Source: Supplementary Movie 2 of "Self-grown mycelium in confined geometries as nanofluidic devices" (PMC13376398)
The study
The authors inoculate mycelium (the network of thread-like hyphae) of several mushroom-forming fungi into small confined spaces such as channels, gaps and meshes. They then freeze-dry the devices and test how ions move through them.

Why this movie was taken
It is one of four movies of live mycelium in microchannels, differing in species, channel shape and growth environment (aerial, submerged or mixed). This one shows Pholiota adiposa in the aerial form, that is, not submerged in liquid medium. The channel is cylindrical, about 88 µm in diameter, cast in PDMS (clear silicone) around a copper wire and bonded to glass. Nutrients and liquid culture are placed in a reservoir at one end; the other end is the oxygen-rich side. Single panel, time-lapse light microscopy; no dye or fluorescent marker is mentioned. The ends of the channel and the structure at the left are not labelled. The printed clock runs from 0 to 24.0 hours. Scale bar 100 µm.

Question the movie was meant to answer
How does aerial mycelium behave inside a narrow channel over a day, and does its extent or density change, where and how fast?

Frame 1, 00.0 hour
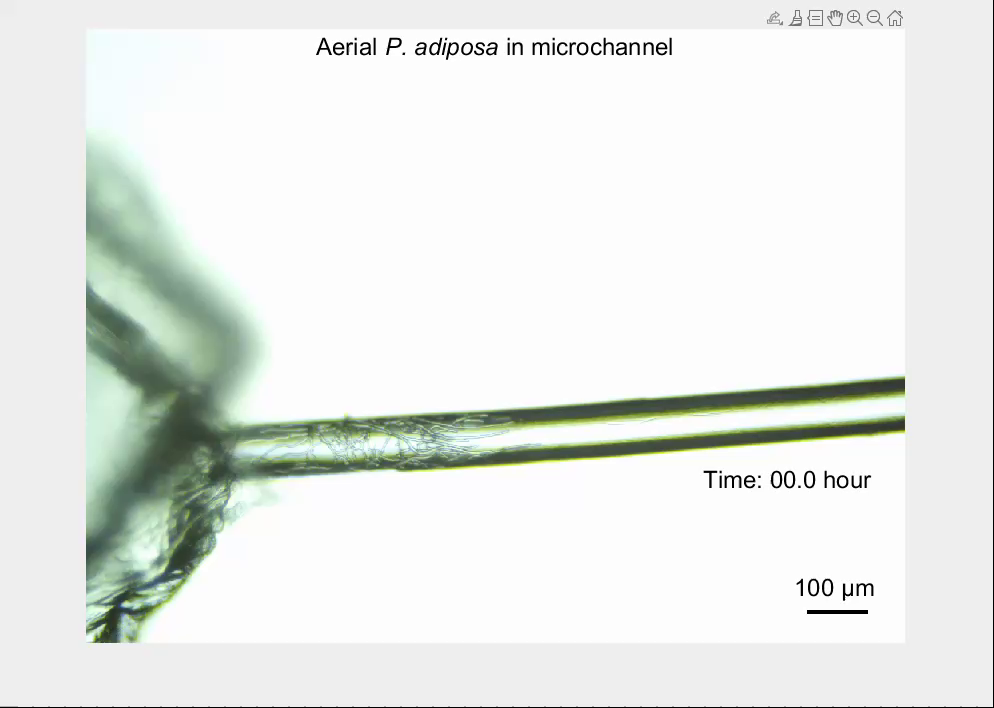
Pholiota adiposa has already entered the channel, and its hyphae form a loose network in the stretch nearest the wide, unlabelled structure, which is probably a chamber or reservoir edge. Each hypha is a walled tube that lengthens only at its tip, where turgor pushes out wall softened by newly delivered vesicles. Branches behind the tip fill space, and in basidiomycetes fusions can link them into a network. Aerial hyphae have no surrounding medium to feed from, so water and nutrients must reach their tips through the older mycelium.

The hyphae are densest roughly 100–400 µm from the mouth, where many cross the bore or curve against its wall. Ahead of them, a few thin hyphae run nearly parallel to the channel axis, to about 500 µm, with fainter traces farther on. That pattern suggests explorers guided by the wall, with branching behind, but one frame cannot show which way they grew or whether they are still growing. The dark bands, probably refraction at the curved wall, could hide hyphae there.

Beyond this, most of the visible channel looks empty. The coming day tests whether the mycelium extends into that space, thickens where it already is, or stalls for lack of water, food or oxygen.

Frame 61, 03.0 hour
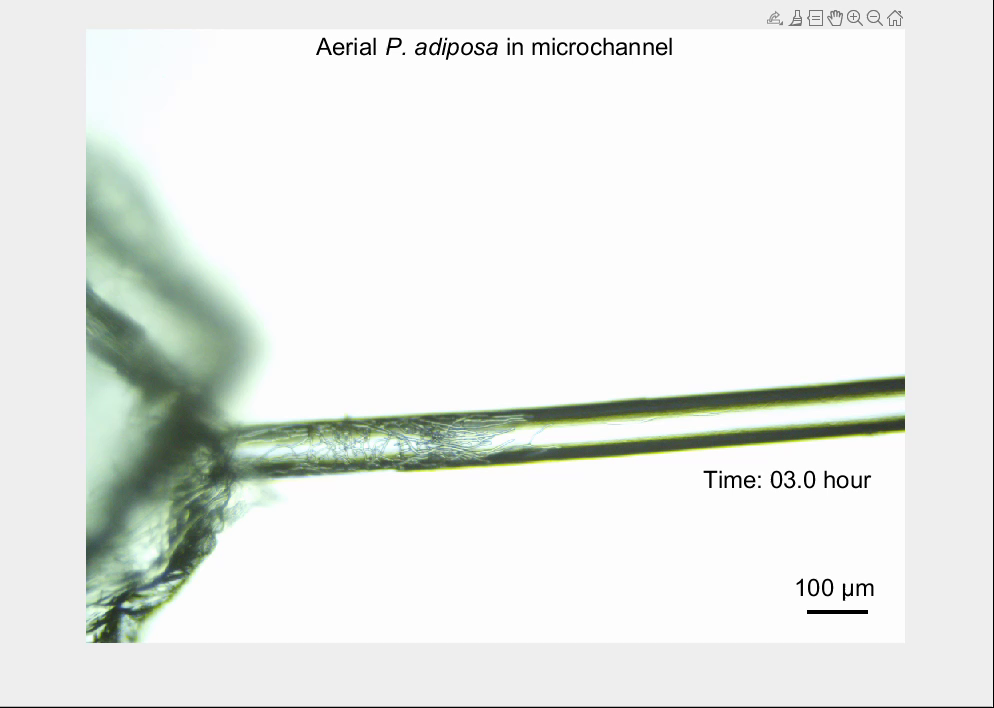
The mycelium is both creeping forward and filling in, so at least some of these aerial hyphae are alive and growing. Over three hours the tips along both walls gain about 30–35 µm, or 10–15 µm per hour, while the fan behind them becomes visibly denser: its darkest stretch, about 330 µm from the mouth, lets through roughly 40% of the light of open bore, down from about 60%.

The leading hypha along one wall also branches. A bud appears on its flank by half an hour, about 10–15 µm behind where the tip lay at the start, and the new side hypha curves steeply across the open bore toward the opposite wall. It reaches roughly 40 µm long, so branching here adds an explorer at the front as well as filling behind it. A side branch starts when vesicles are redirected to a new spot on the older wall, letting turgor push out a second tip.

Most other new filaments run along the channel and away from the mouth, which supports the earlier reading of outward growth guided by the wall. The fainter traces farther along have hardly changed, so they may be stalled hyphae or marks on the channel wall rather than active explorers.

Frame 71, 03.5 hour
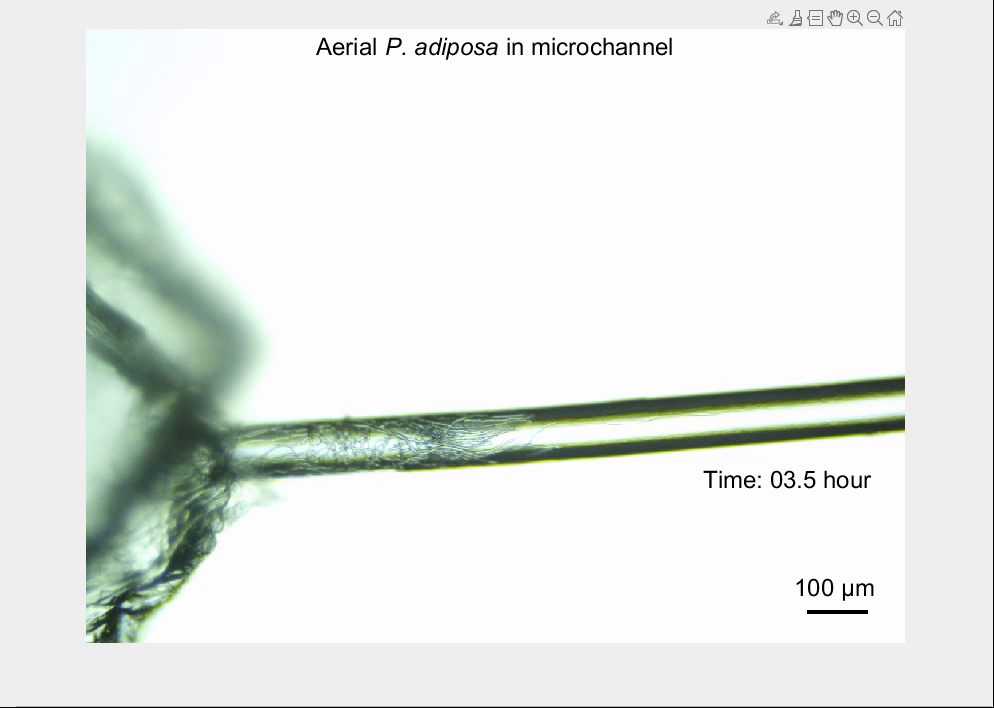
The mycelium continues its slow advance, with little visible change in half an hour. The leading hyphae along the wall and in the fan seem to reach a few micrometres farther, close to the limit of what can be resolved here. At the earlier rate of about 15 µm per hour, only 7–8 µm would be expected, so this interval fits steady tip growth but cannot show whether it is speeding up or slowing.

Nearer the mouth, the crossing hyphae keep the same paths and the sparse stretch beside the chamber does not noticeably fill. That is expected of older hyphae, whose hardened walls no longer lengthen, though they probably still carry water and nutrients forward; no flow can be seen at this magnification. Any new growth is therefore at or just behind the front, while the faint traces farther along remain unchanged.

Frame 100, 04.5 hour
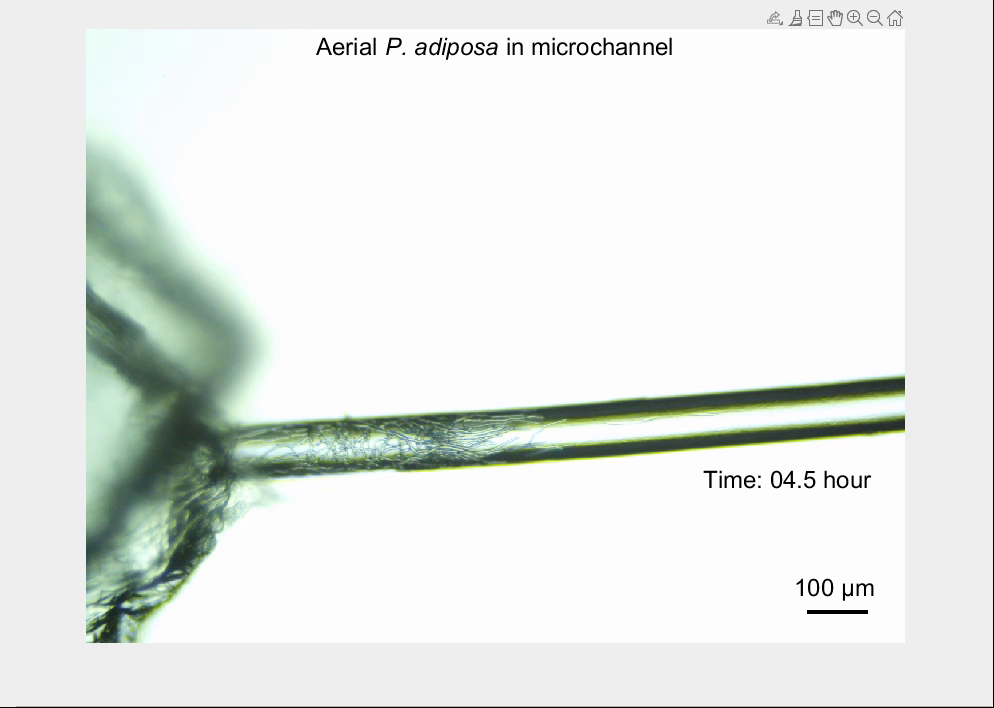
The leading hyphae keep lengthening at their tips. The tip of the hypha curving across the bore advances about 15–20 µm in this hour and now meets the dark band at the channel's side. The tip along the wall it is approaching gains about 16 µm, while the leader along the other wall gains only about 5–7 µm. Growth at the front is thus fairly steady but already differs between neighbours, and the front moves because existing tips extend.

This is slow: P. adiposa colonising solid cultivation material covered about 66 mm in 20 days, near 140 µm per hour (PMC12111476). The tips may be limited by how fast water and wall-building material reach them from behind, although low humidity or local oxygen could also explain it.

The curving hypha is probably about to be steered by the wall, but this projection cannot show whether it spans open air or already lies on the curved surface. Behind the front, the crossing hyphae keep their paths, and the densest stretch of the fan darkens slightly further, which fits continued filling between them.

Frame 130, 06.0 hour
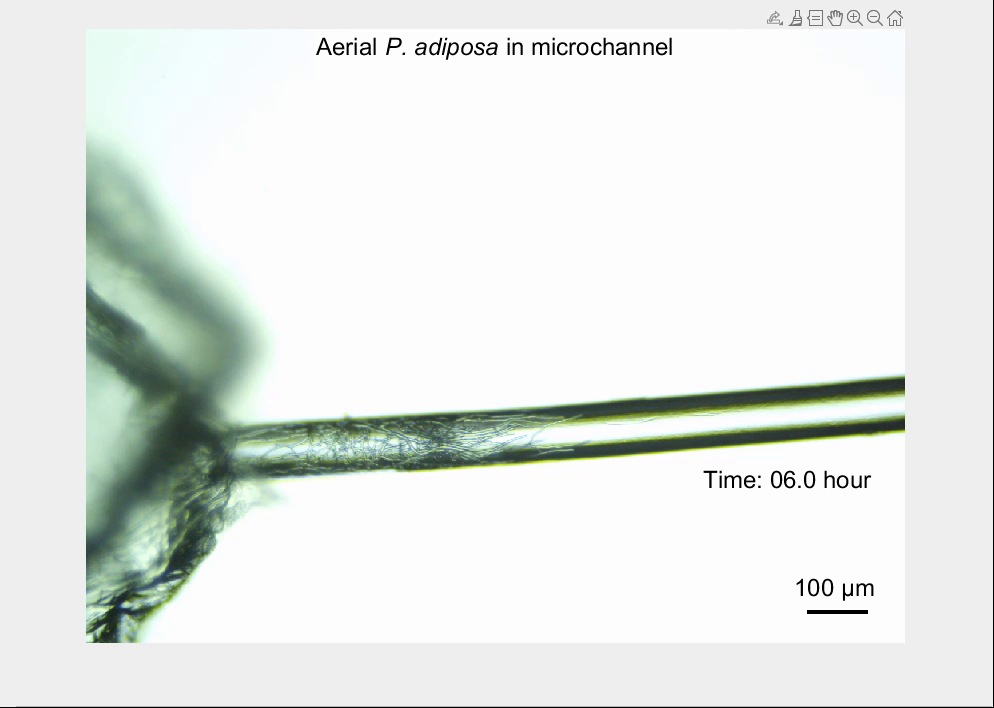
The leading hyphae keep extending, and contact with the wall seems to be steering one of them. The hypha that curved across the bore has gained about 25 µm in 1.5 hours. Its newest stretch lies over the dark band and runs closer to the channel axis than the steep segment behind it. A tip that meets a surface it cannot penetrate commonly keeps growing but slides along it, so the channel probably turns a crossing hypha into a lengthwise one.

The tips near both walls gain roughly 20–35 µm, or 13–23 µm per hour, so growth shows no sign of failing supply. On the wall opposite the curving hypha, the leader's end changes from blurred to sharp in the last half hour, which fits a free-standing tip touching the wall and clinging to it. Beside it, a fainter hypha appears along the edge of the bright bore and reaches about 580 µm from the mouth, making it the farthest new growth.

The fan behind also fills, with its darkest stretch now passing about a quarter of the light of open bore. Nearer the mouth, the older network holds its paths.

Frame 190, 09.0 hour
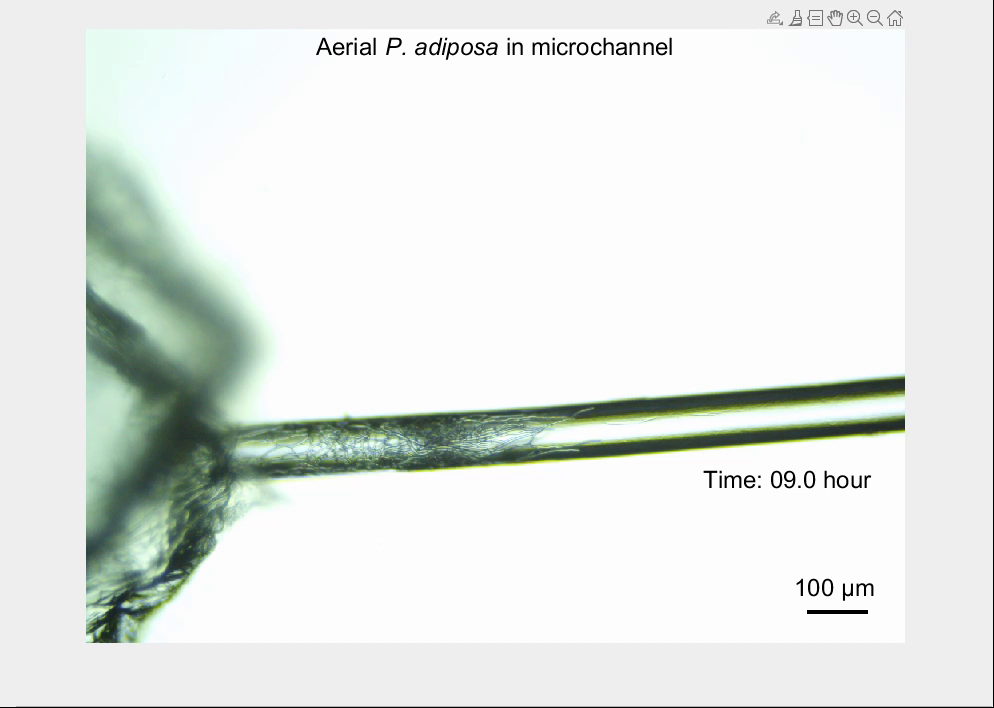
The mycelium is now putting more growth into filling the channel than into reaching farther. Over three hours, the fan behind the leaders becomes denser, and its ragged edge moves roughly 30–50 µm across bore that was mostly open. Around 330 µm from the mouth the light passing falls from about a quarter to a sixth of that in open bore, and this dark stretch widens in both directions. The leaders gain less: about 20 µm for the curving hypha, about 20 µm for the faint hypha along the edge of the bright bore, and only 9 µm, or 3 µm per hour, for the leader beside it. Followers are therefore catching up.

Many tips and branches probably now draw on the same water and cytoplasm arriving from behind, leaving less for each leader. Drier air ahead could also slow them.

Between 8.0 and 8.5 hours the curving hypha's blurred end abruptly becomes sharp, and its newest stretch now bends to run more nearly along the channel. Its neighbours do not sharpen with it, so this is not simply refocusing. It fits a tip that had been free in the air touching the curved wall and clinging to it, which supports the earlier steering reading. The sparse stretch at the mouth changes little.

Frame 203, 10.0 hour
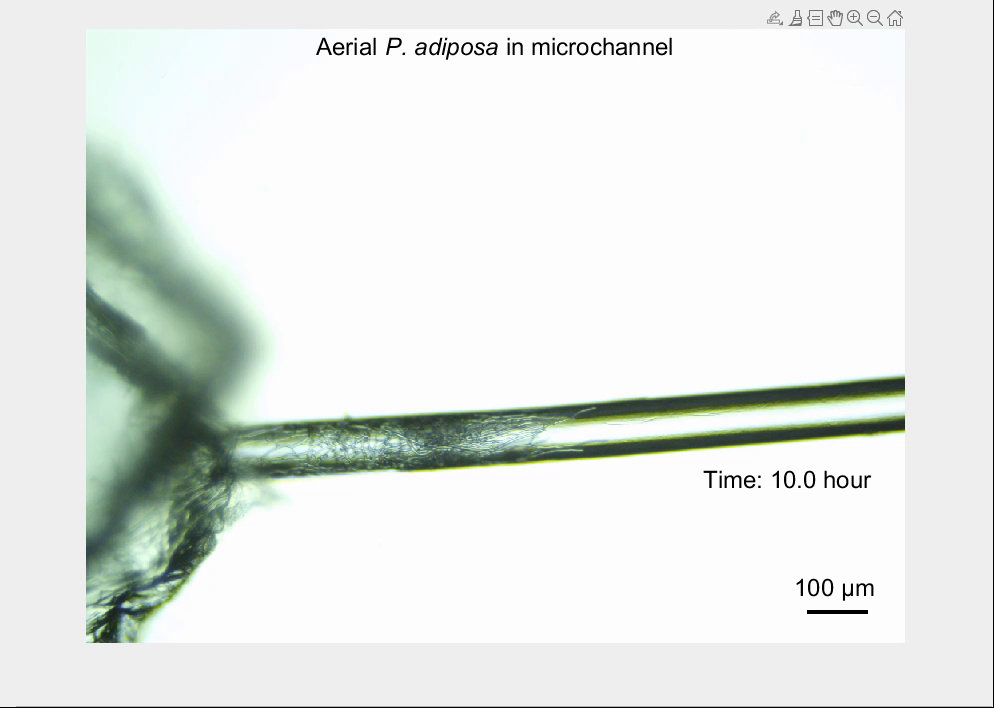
The mycelium fills and reaches at the same time, but not evenly. Along the wall where the curving hypha crosses, followers thicken the bundle beside its base, and the fan's ragged edge creeps roughly 5–10 µm farther into open bore. The farthest tip, a faint hypha along the edge of the bright bore, gains about 10 µm and now ends roughly 610 µm from the mouth. The leader beside it gains about 6–7 µm, twice its rate over the previous three hours, while the curving hypha adds only about 3 µm and is nearly stopped.

The slowdown is therefore particular to the curving hypha rather than shared by all leaders, so a condition common to the whole front, such as dry air, would not easily explain it. Having just met the wall, its tip may have been checked by contact, or its own supply may be weaker; neither can be seen here.

Hyphae following others probably grow through air kept moist by their neighbours and sit closer to the incoming supply. The dark stretch within the fan keeps losing light and widening slightly, so added biomass remains concentrated there.

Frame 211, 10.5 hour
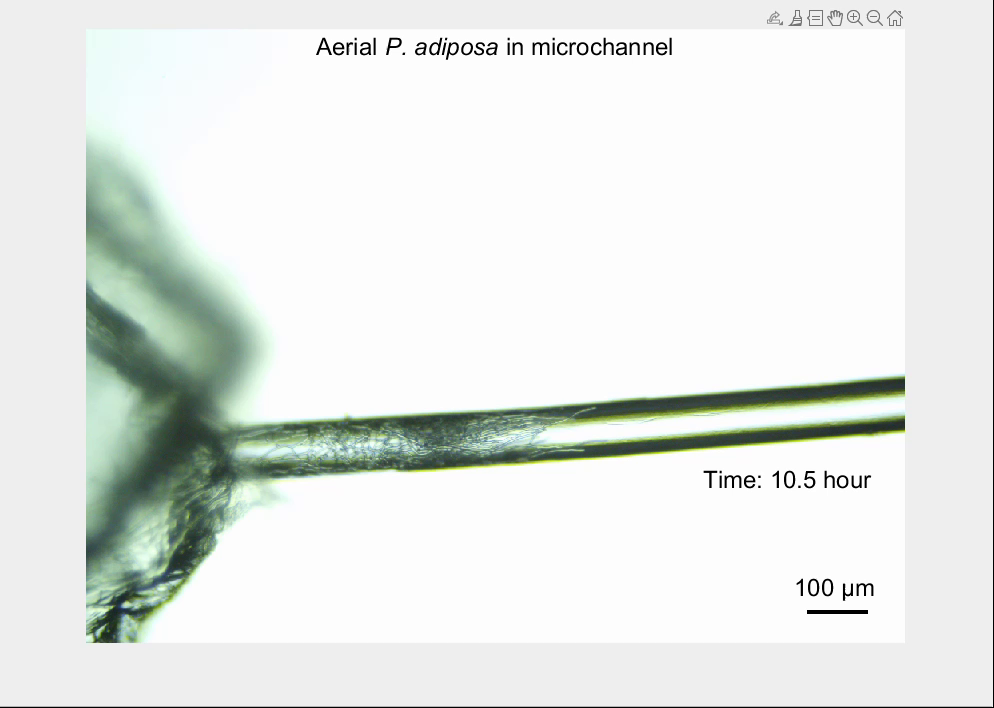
The mycelium holds almost still over this half hour, so the leaders' slowdown continues. The curving hypha's tip shows no measurable gain, and the leader along the opposite wall gains perhaps 2 µm, which is too little to distinguish from no growth. At the early rate of about 15 µm per hour, each would have added 7–8 µm. This makes a brief lull less likely, though half an hour cannot separate very slow extension from a true stop.

The fan behind them may be slightly fuller along the wall where the curving hypha crosses, but its ragged edge does not clearly advance. Filling therefore continues slowly at most. The leaders keep their shape and show no visible collapse or retreat, so they have probably slowed rather than died, although an emptied hypha can keep its form because its wall is rigid. Near the mouth, the older hyphae keep their paths.

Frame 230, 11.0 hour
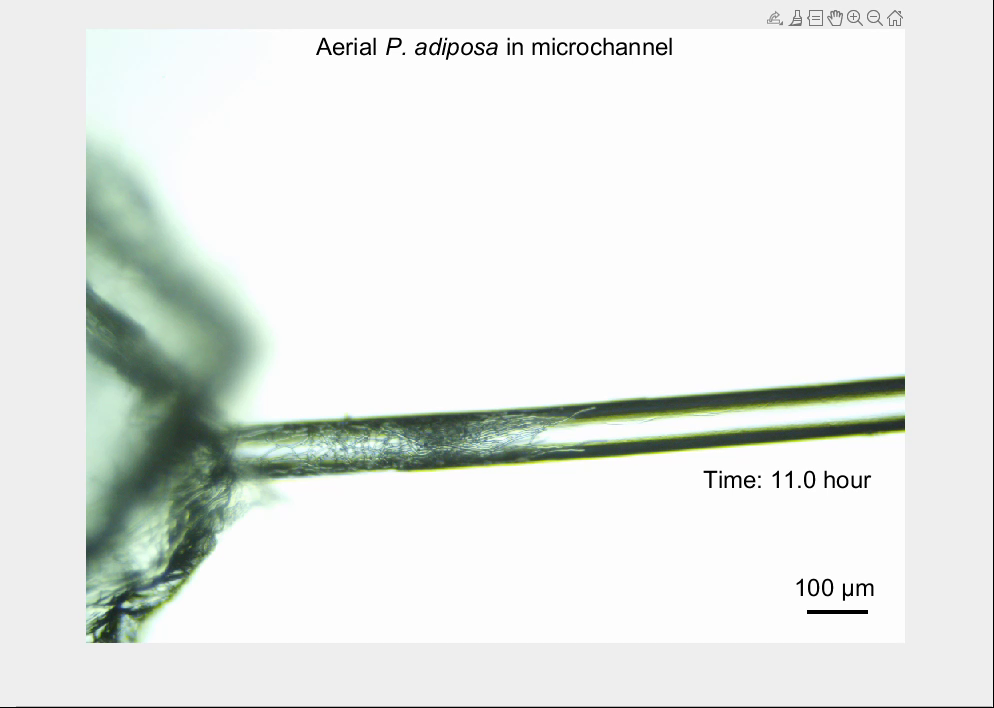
The leading hyphae remain stalled or nearly so. The curving hypha's tip gains nothing, the leader along the opposite wall adds about 1 µm, and the faint hypha that reaches farthest also holds, extending the lull to a full hour. Their shapes are unchanged, so they have not collapsed, but that alone cannot show they are alive.

The fan is still filling slowly behind them. The light passing through its middle falls by a few percent over half an hour, and the dark stretch at its base keeps both its edges to within a few micrometres, if anything widening toward the front. That is what a trickle of new branches and followers would do, each adding wall surfaces that scatter light in air. A little moisture gathering on hyphae could also change how they scatter, so this small loss of light is weak evidence by itself, though it continues the same steady trend.

Filling thus goes on while reaching nearly stops. Young branches near the incoming supply probably have first call on water and cytoplasm, while the leaders sit at the end of the line. The faint distant traces still do not grow.

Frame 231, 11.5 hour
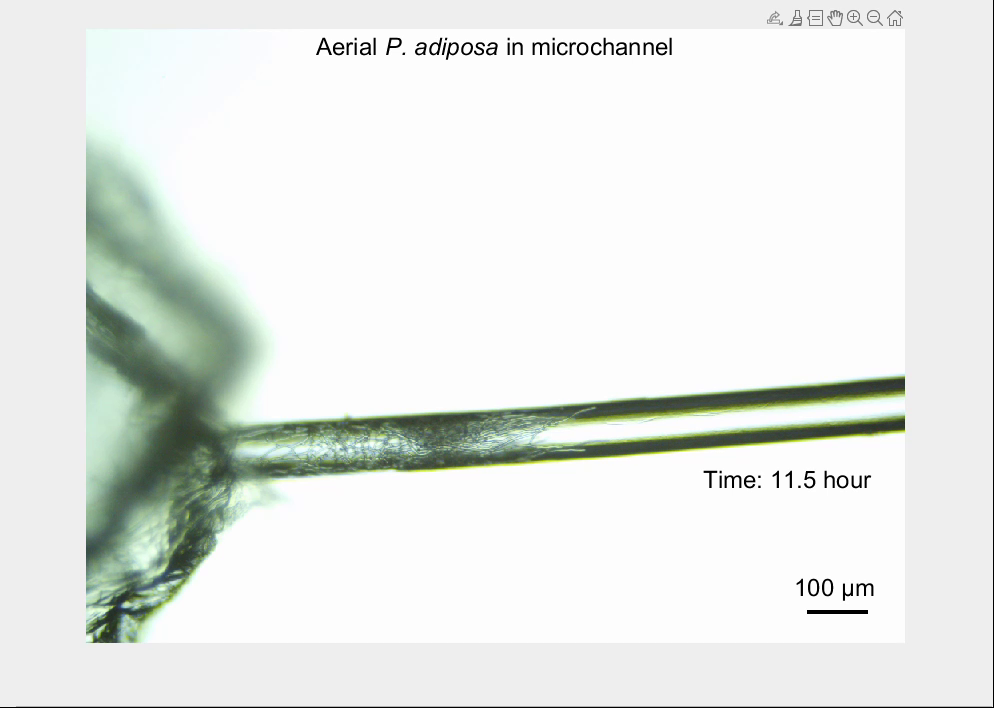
The fan keeps filling while the leading hyphae barely move. The light passing through its middle, about 420–460 µm from the mouth, falls by roughly a tenth in this half hour, faster than before. Several follower tips beside the base of the curving hypha also edge farther along that wall. Added filaments in air explain both changes, because each new wall surface scatters more light.

The curving hypha still ends where it did, and the leader along the opposite wall adds only about 1 µm. Over the last 1.5 hours that leader has averaged 2–3 µm per hour, close to its rate between 6 and 9 hours, so it is creeping rather than stopped. The curving hypha may be dormant or dead; both would look the same.

The whole image brightens slightly in this interval because of a camera shift, so the dark zone's apparent lightening does not mean that moisture is spreading. Compared with open bore, the zone is a little darker than before, which favours growth.

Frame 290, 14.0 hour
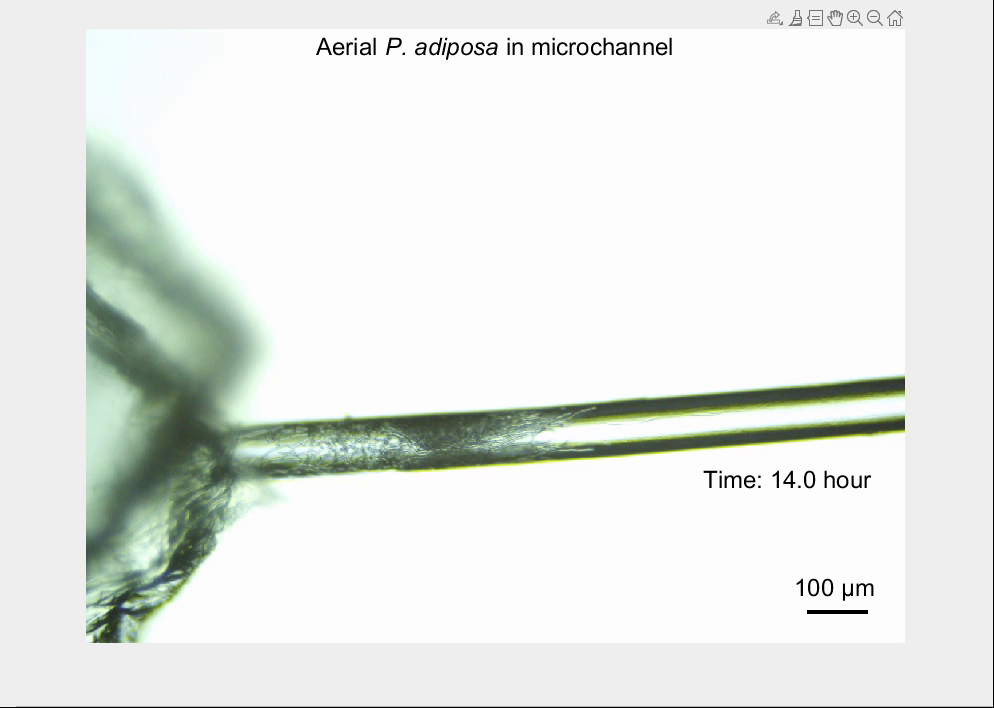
The mycelium grows faster again, both at its edge and within. The leader along the wall opposite the curving hypha lengthens by about 14 µm in 2.5 hours, or 5–6 µm per hour, roughly double its recent creep. Followers beside the curving hypha's base reach about 25 µm farther along the wall, near 10 µm per hour, while the curving hypha's own tip has not moved. Tips so close together probably differ in how much water and cytoplasm reaches them, though damage to the curving tip would look similar.

Within the fan, the dark stretch now passes almost no light at its centre and spreads, mostly toward the front: its forward edge moves about 30 µm and its mouthward edge about 6 µm back toward the mouth. Branches and followers packing an air-filled space would do this.

The curved boundary on its mouth side follows a bundle of crossing hyphae that has been there since the start, so it is probably made by old hyphae rather than by a liquid surface. In the companion mixed aerial–submerged channel, a true liquid front is a heavy dark line, and the side bands almost vanish behind it. Here the bands continue on both sides of the boundary, so a liquid-filled stretch is unlikely, although thin films remain possible.

